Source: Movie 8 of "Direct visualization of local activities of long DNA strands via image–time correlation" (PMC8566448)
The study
The authors film purified bacteriophage T4 DNA (166 kbp, contour length 57 µm) in propanol-water with the hydrophobic antagonistic salt PPh4Cl, and test whether pixel-by-pixel intensity correlation over time can quantify how the DNA molecules move and change shape. There are no cells.

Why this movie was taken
It is the top-center region of recording Data No. 14, one of two regions of that recording chosen for comparison, at 1 mM PPh4Cl. DNA is stained with the fluorescent dye YOYO-1 and imaged by fluorescence video microscopy (100x oil objective, about 25 °C, about 30 frames per second). The camera was black and white; colour was added afterwards: green is high fluorescence (DNA), blue is the non-fluorescent background. Single panel, no clock or scale bar. DNA may appear as extended strands or compact globules; dye bleaching is possible.

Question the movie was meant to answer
How do the DNA molecules in this region move, change shape and relate to one another over time?

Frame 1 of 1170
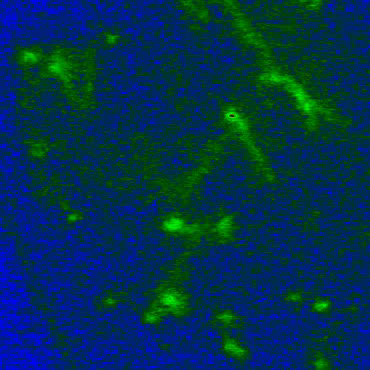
The system is purified T4 phage DNA, with no proteins or cells to fold or move it. Each 166-kbp double helix is 57 µm long, stiff over tens of nanometres but flexible over microns, so in good solvent thermal motion normally keeps it as a loose, constantly rearranging coil. Its phosphates repel one another. In other work propanol alone can fold λ-phage DNA from coil to globule (PMC7407297), and the hydrophobic cation PPh4+ can probably associate with the DNA, so together they may shift the balance between open coil and condensed globule. YOYO-1 intercalates along the helix, so local brightness roughly reports how much DNA lies in that spot and in focus. The experiment asks whether intensity correlations can capture how the strands move and change shape.

At the start, the DNA is in mixed conformations. Several molecules are drawn out into long strands, while others are compact spots. In the centre two arms, one much fainter, meet at a dense corner, so DNA is concentrated where they join; the corner's dark core is probably display saturation, not a hole. The two blobs below it are joined by a faint bridge, either one molecule with two dense regions or two in contact. Hazy strands probably lie out of focus. Such elongation suggests flow or attachment to glass or other DNA, but one frame cannot distinguish these.

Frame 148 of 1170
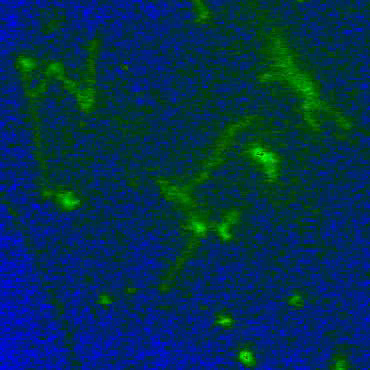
Over roughly five seconds, the DNA behaves like polymer held at a few points while its free segments fluctuate. The upper-left zigzag sharpens and the forked strand at upper right keeps its two prongs while its upper portion swings and blurs, so these molecules are probably stuck to glass or to one another.

Both central arms stay extended for about 4 s. Then, within about 0.2 s, the right arm leaves the corner and shortens into a bright clump near its lower end, taking the corner's density with it. That end had barely moved, so the upper part probably lost its hold and the chain recoiled entropically. The left of the two earlier blobs lies on an anchored strand, and the right one mostly appears separate, which weakens the single-molecule reading.

A bright coil at the far end of the tail below the centre leaves within about two seconds, while the tail stays stretched, so the coil was a visitor rather than the hold. A hazy coil then drifts up to the central strand's left prong, and later one sits beside the left strand's lower end. These could be the same molecule moving in and out of focus, but its identity isn't certain.

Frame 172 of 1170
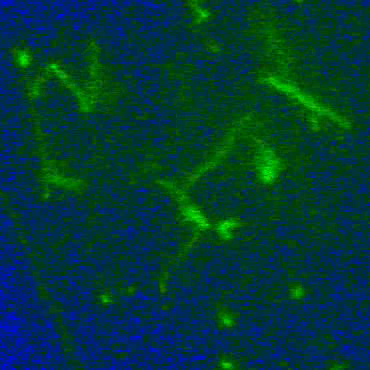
Over about 0.8 s, the DNA's attachment points hold while the slack between and beyond them keeps rearranging. At upper right, a straight segment sharpens between two nearly stationary ends as the upper portion blurs, so the fork is probably a mobile chain lying against a pinned strand. The zigzag's corners also stay put.

The coil by the left strand's lower end shifts upward, dims and spreads into a streak while the strand's end stays in place. It's therefore a loose coil, perhaps tethered or entangled there, rather than a rigid globule. The recoiled clump right of centre likewise softens and sends a faint tail toward the neighbouring arm's tip, so the earlier inference that its upper part let go is less certain: a thin link may remain.

Below it, the dense spot on the anchored strand lengthens along the chain, probably as slack redistributes. It comes up against the neighbouring coil, but that coil keeps changing shape on its own, so contact doesn't prove a join.

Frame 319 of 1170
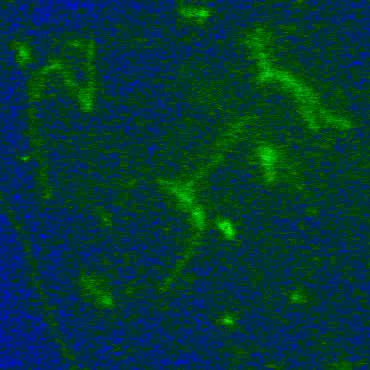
Over about five seconds, the DNA settles into two populations: pinned chains whose slack keeps fluctuating, and free coils that drift through. The zigzag, the central branched strand and the fork's prongs keep their positions, while the fork's upper chain repeatedly spreads into a haze and sharpens again, ending sharply bent.

The recoiled arm right of centre stays anchored low down. About 1.6 s in, it stretches as an arc to the neighbouring arm's tip, then shortens again, becomes compact, and ends as a dense clump with a tail. Its earlier collapse was therefore reversible, more like a slack chain changing extension than condensation; whether a thin link persists is unresolved.

The coil near the left strand's lower end spreads into a haze and moves away while that end stays put, so lasting tethering there now looks unlikely. A coil, probably the same one, gathers nearby about 0.8 s in, drifts onto the middle of the strand by about 1.2 s and rests against it for over a second before it is lost: a passing contact, not a join. Diffuse coils then appear at lower left, and one comes beside a stationary spot there, probably by diffusion; the streak now at that spot could be the same coil. The dense spot on the central strand shifts along it, but a gap separates it from its neighbour in most views, favouring two molecules.

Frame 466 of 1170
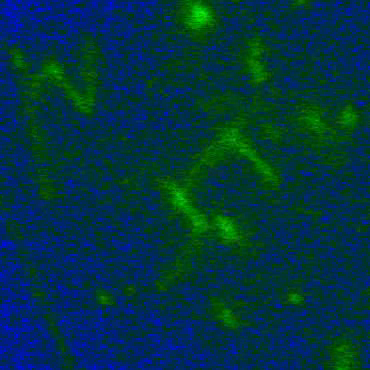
The fork at upper right comes apart in three steps, while a new bridge forms beside it. At first two chains run from a dense upper mass to separate stationary ends. About 1.9 s in, the right chain parts and its lower piece recoils to its own end. About 3.5 s in, the dense upper mass pulls away as a separate coil and moves up against another coil, leaving the left chain taut between two fixed points; this supports the earlier picture of a mobile chain lying against a pinned one. At about 4.4 s the left chain parts along its length within about 0.1 s, and DNA gathers at both former ends. DNA on both sides suits a break within the chain. YOYO-1 photocleavage, a known hazard of imaging stained DNA (PMC5687005), could do this, though two overlapping chains separating would look similar.

The recoiled central arm reaches its neighbour briefly at about 1.9 s, draws back, then from about 3.2 s spans to it and stays extended. The neighbour bends where the two meet, which suggests mechanical coupling by entanglement or contact, although overlap isn't excluded.

The lower-left streak spreads and leaves, exposing the stationary spot, as expected for a visiting coil.

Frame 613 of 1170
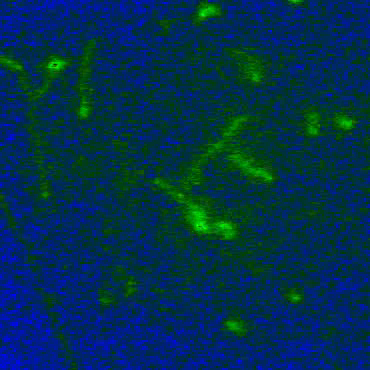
Two more stretched chains lose a link and recoil within half a second of each other, showing that this pinned DNA was stored under tension. About 2.9 s in, the tail below the central strand's corner comes loose at its far end and over about half a second runs back into the corner, which becomes denser. Its far hold probably failed, letting thermal motion pull the chain into a coil. At about 3.3 s, the zigzag's middle segment parts: DNA gathers at its upper corner over the next 0.4 s and at the foot of the remaining straight limb. Signal at both ends suits a break, perhaps YOYO-1 photocleavage, or separation of two overlapping chains. The foot kept its place, so it was an independent hold.

The right central arm's contact moves down the neighbouring strand from near its tip, then the arm shortens, reaches across again and ends separated by a gap. This favours a sliding, reversible entanglement or contact over a fixed join. The enlarged corner now touches the neighbouring coil, but their earlier separation still favours two molecules. The fork's two remnants keep fluctuating near their former holds.

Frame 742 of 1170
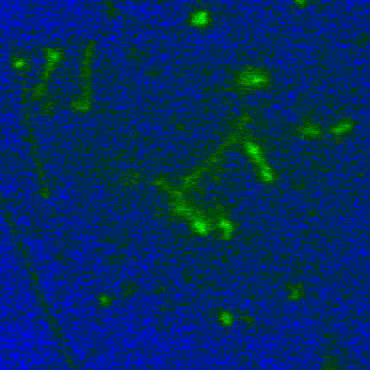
No further chain clearly breaks over these roughly four seconds: the recoiled DNA fluctuates about its surviving holds. The central corner, which gained DNA when its tail collapsed, alternates between a compact clump and a streak along its strand, ending drawn out with a dense tip. It therefore behaves as a soft coil rather than a condensed globule. The neighbouring coil touches it at times, but a gap separates them at the end, again favouring two molecules.

The right central arm repeats its reach and retreat: it shortens by about 1.5 s, spans to its neighbour's tip at about 3.6 s, then draws back, while its lower end stays put. Reversible contact or a thin, unseen link both fit.

DNA at the zigzag's upper corner stays on the limb that already joined it to the long strand and doesn't restore the lost segment, and the straight limb's foot bends freely, so that separation has lasted. The fork's remnants briefly come close, then part, showing proximity without a lasting rejoin.

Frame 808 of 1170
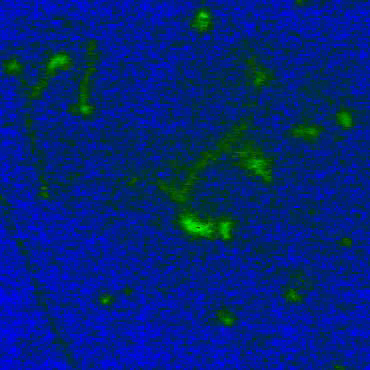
Over about 2.2 s the DNA relaxes and re-extends about its existing holds, with no clear new break, so thermal motion is mainly rearranging slack. The right central arm, drawn out at first, shortens into a loose coil by about 0.7 s, stays short for over a second, then spreads toward its neighbour again while its lower end holds. The neighbour stays extended throughout, so it doesn't need this contact to remain stretched.

The zigzag's upper limb, rooted on the long strand, straightens away from it and lengthens by about 40% by 0.8 s, reaching past the former corner, then gathers back into a dense clump. An end that swings and retracts like this fits a free end left by the lost segment. The coil above the central arms changes faster: it flattens, rounds up, then becomes a dim streak, suggesting an open coil partly leaving focus rather than a rigid globule.

The central corner's dense DNA swings sideways toward the neighbouring coil, leaving only a faint link to its strand. That link may be thin or out of focus, and a narrow gap still favours two molecules. The fork's remnants remain separate.

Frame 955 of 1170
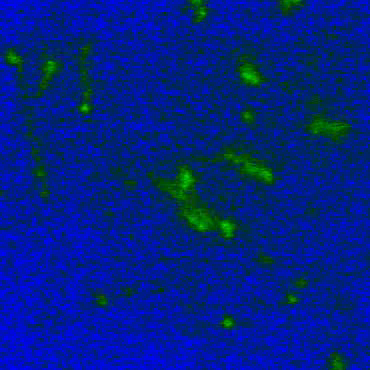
The long arm rising from the central corner finally fails, releasing its stored tension. It still spans at about 1.6 s, fading beyond its middle. Within about 0.1 s a gap opens below its tip, and over the next 0.3 s or so its DNA runs back to the corner, leaving a small spot near the former tip. That remnant favours a break near the upper hold, possibly YOYO-1 photocleavage, though separation from another piece of DNA held there would look similar. The recoiled DNA then fluctuates and forms a clump above the corner.

The right arm keeps its lower hold and can still extend after this loss, ending with a faint tail toward the recoiled clump, so its extension does not require a stretched neighbour.

Almost at the same moment the faint strand at lower left loses its upper end and, in about a second, recoils along its own line into a haze at the field's edge. This is a recoil toward a surviving lower hold rather than a drift away. The corner's dense DNA lies along its strand again, supporting a surviving link. DNA briefly bridges the zigzag's upper corner and the coil to its left, then parts. The fork's remnants meet, part and overlap again, which does not prove rejoining.

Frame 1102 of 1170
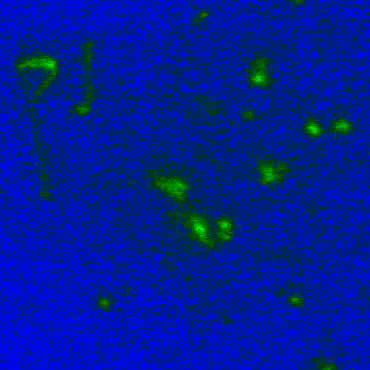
Over about five seconds, the DNA keeps relaxing around its holds, but the right central arm probably loses part of its length. It shortens to a compact coil within a second, loosens, and at about 2.6 s stretches up toward the spot left at the lost long arm's tip. Within about 0.1 s gaps open along it: one piece lingers by the spot and disperses by about 4.3 s, while the lower part draws in to a coil roughly a quarter dimmer than before, although the neighbouring coil keeps its signal. A break in the arm, possibly photocleavage, fits best, though a drifting coil lined up by chance could look similar. The arm no longer clearly spans to the recoiled clump.

The spot itself keeps its place, supporting a hold there. The fork's remnants, overlapping at the start, end as two coils, so their meeting wasn't a rejoin. The coil above keeps its place while spreading and compacting, so it is probably held, too.

The central chain's clumps remain soft: a faint link between them comes and goes, and the neighbouring coil touches and parts. DNA bridges the zigzag's upper corner and the coil to its left at about 1.4 s, parts, and bridges it again at the end. This is repeated contact, or a slack link drawn out, not a proven join.

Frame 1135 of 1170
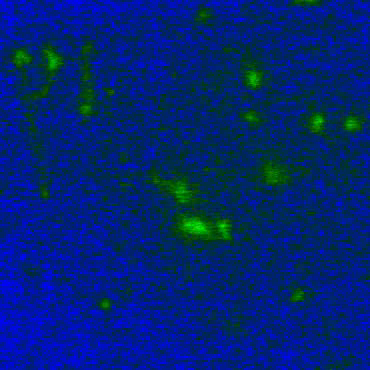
The DNA keeps fluctuating thermally about its holds during this last second or so, and no chain clearly breaks. The bridge between the zigzag's upper corner and the coil to its left is gone within about 0.2 s and does not return, so it was a brief contact or a slack extension rather than a join. The corner's own tail still bends toward the long strand, so that association is the more persistent one.

The right central arm changes most: it contracts to a compact coil by about 0.4 s, then loosens, draws out and ends as a dim, broad haze over its lower hold. This fits an open coil spreading, perhaps partly out of focus, and it never spans to the recoiled clump.

The central strand's dense DNA touches the neighbouring coil, parts and meets it again while swinging sideways, so contact alone still doesn't prove a link. The fork's remnants stay apart, and the spot at the lost arm's former tip holds its place.

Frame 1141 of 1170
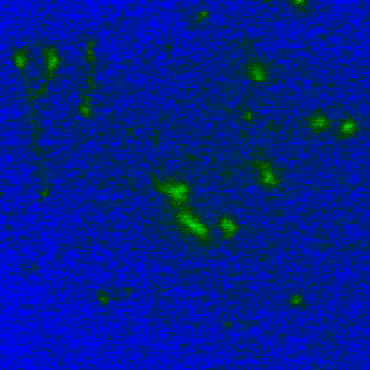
Within about 0.2 s, the DNA mainly redistributes slack around its existing holds, with no clear break or release. The right central arm, which had spread into a haze, gathers over its lower hold by about 0.1 s, then draws out into a short tapered streak while its lower end barely moves. Reversal this fast fits thermal rearrangement of an open, tethered coil, perhaps coming back into focus, and argues against lasting dispersal or stable condensation.

The central strand's dense DNA swings from lying crosswise to a slanting streak in line with the clump above. The faint link between them becomes clearer, supporting one continuous chain, though overlap could look similar. The neighbouring coil stays near its place as a gap opens, again favouring a separate molecule.

The fork's remnants stay apart. The spot at the lost arm's former tip keeps its position but looks smaller; the general background also falls, so this need not mean DNA loss.

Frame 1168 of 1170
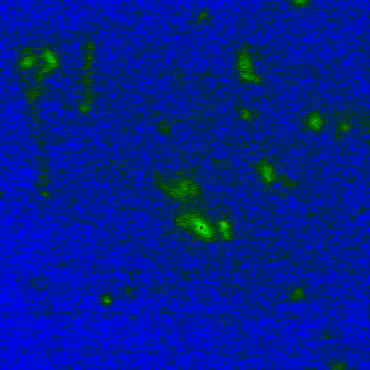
Over about 0.9 s the tethered DNA keeps exchanging slack without a clear break. The central strand's dense lower DNA comes close to the neighbouring coil several times in the first 0.4 s, with a narrow gap or faint bridge between them, then lies against it for about 0.3 s. Just before that it forms an almost continuous arc with the clump above, which supports one chain there. It then kinks and gathers into a dense mass as the upper clump spreads and dims, and a narrow gap to the neighbour reopens, so this contact was not a join.

The right central arm rounds up over its lower hold, then sends a faint tail away from the recoiled clump, as expected for a free end with no lasting link to it.

The zigzag's upper limb straightens away from its root on the long strand, then gathers back close to the left coil, so that earlier contact can recur. A haze above the central strand, followed by a small spot, is probably a free coil drifting into focus.

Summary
The system is purified T4 DNA driven by thermal motion, with conformations set by where chains are held. Held chains stretch between a few fixed points, probably on glass or on other DNA, while their slack fluctuates and free coils drift through. When a hold or the chain fails, entropy pulls the DNA into a soft coil at its surviving hold.

Over about 39 s, at a nominal 30 frames per second, the stretched network came apart stepwise. The right central arm first recoiled at about 4.1 s, then repeatedly re-extended. The fork lost its right chain at about 12.5 s, its loose upper coil at about 14.2 s and its taut left chain at about 15.0 s. The tail below the central corner recoiled from about 18.5 s and the zigzag's middle segment parted at about 18.8 s. The long central arm failed at about 28.6 s, and the lower-left strand recoiled to its lower end almost at once, over about a second. At about 34.5 s the right arm probably lost a piece. Otherwise the DNA mostly exchanged slack around its holds. Coils that kept their place dimmed by only about a fifth to a quarter, so bleaching was modest; the hazy background first rose, then fell, with a marked step near 25 s.

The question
The movie answers it partly. It clearly shows two kinds of motion: reversible fluctuation of held chains, and abrupt, lasting loss of extension. Frames 319, 742 and 1102 show the sequence: a connected fork and stretched arms, then two separate fork remnants, then a collapsed central arm with a spot at its former tip. Frames 1102–1168 show coils touching and parting without a lasting join, so most pairs look like separate molecules.

Identity and connectivity remain uncertain, because chains overlap, thin links may be invisible and DNA leaves focus. Absolute times are uncertain too: the companion movie of this recording holds the same course of events in 585 pictures, so true durations could be half as long. One region at one salt concentration cannot show what PPh4Cl does, and viewing alone does not validate the correlation method.

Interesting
First, stretched chains failed one after another, each within about 0.1 s, and several left DNA on both sides of the gap. This could be YOYO-1 photocleavage, a recognised hazard of imaging stained DNA (PMC5687005), or overlapping chains separating or holds slipping. I'm confident of the recoils, but not of the cause. Varying light dose, adding oxygen scavengers and imaging intermittently would separate these.

Second, the right arm repeatedly reached its neighbour and withdrew, with contact once sliding along it. This could be weak, reversible DNA–DNA attraction or entanglement, perhaps influenced by PPh4+, or simply chance overlap. I'm moderately sure of the reach, less of coupling. Two-colour labelling, three-dimensional imaging and a PPh4Cl series would test it.

Third, recoiled DNA stayed soft, spreading and gathering within tenths of a second, and the central coil lay against its neighbour for a few tenths of a second near the end without merging. Entropic collapse seems likelier than condensation at this salt level. I'm fairly sure of the softness. Measuring coil size and relaxation time against salt and propanol, on passivated glass, would test this.

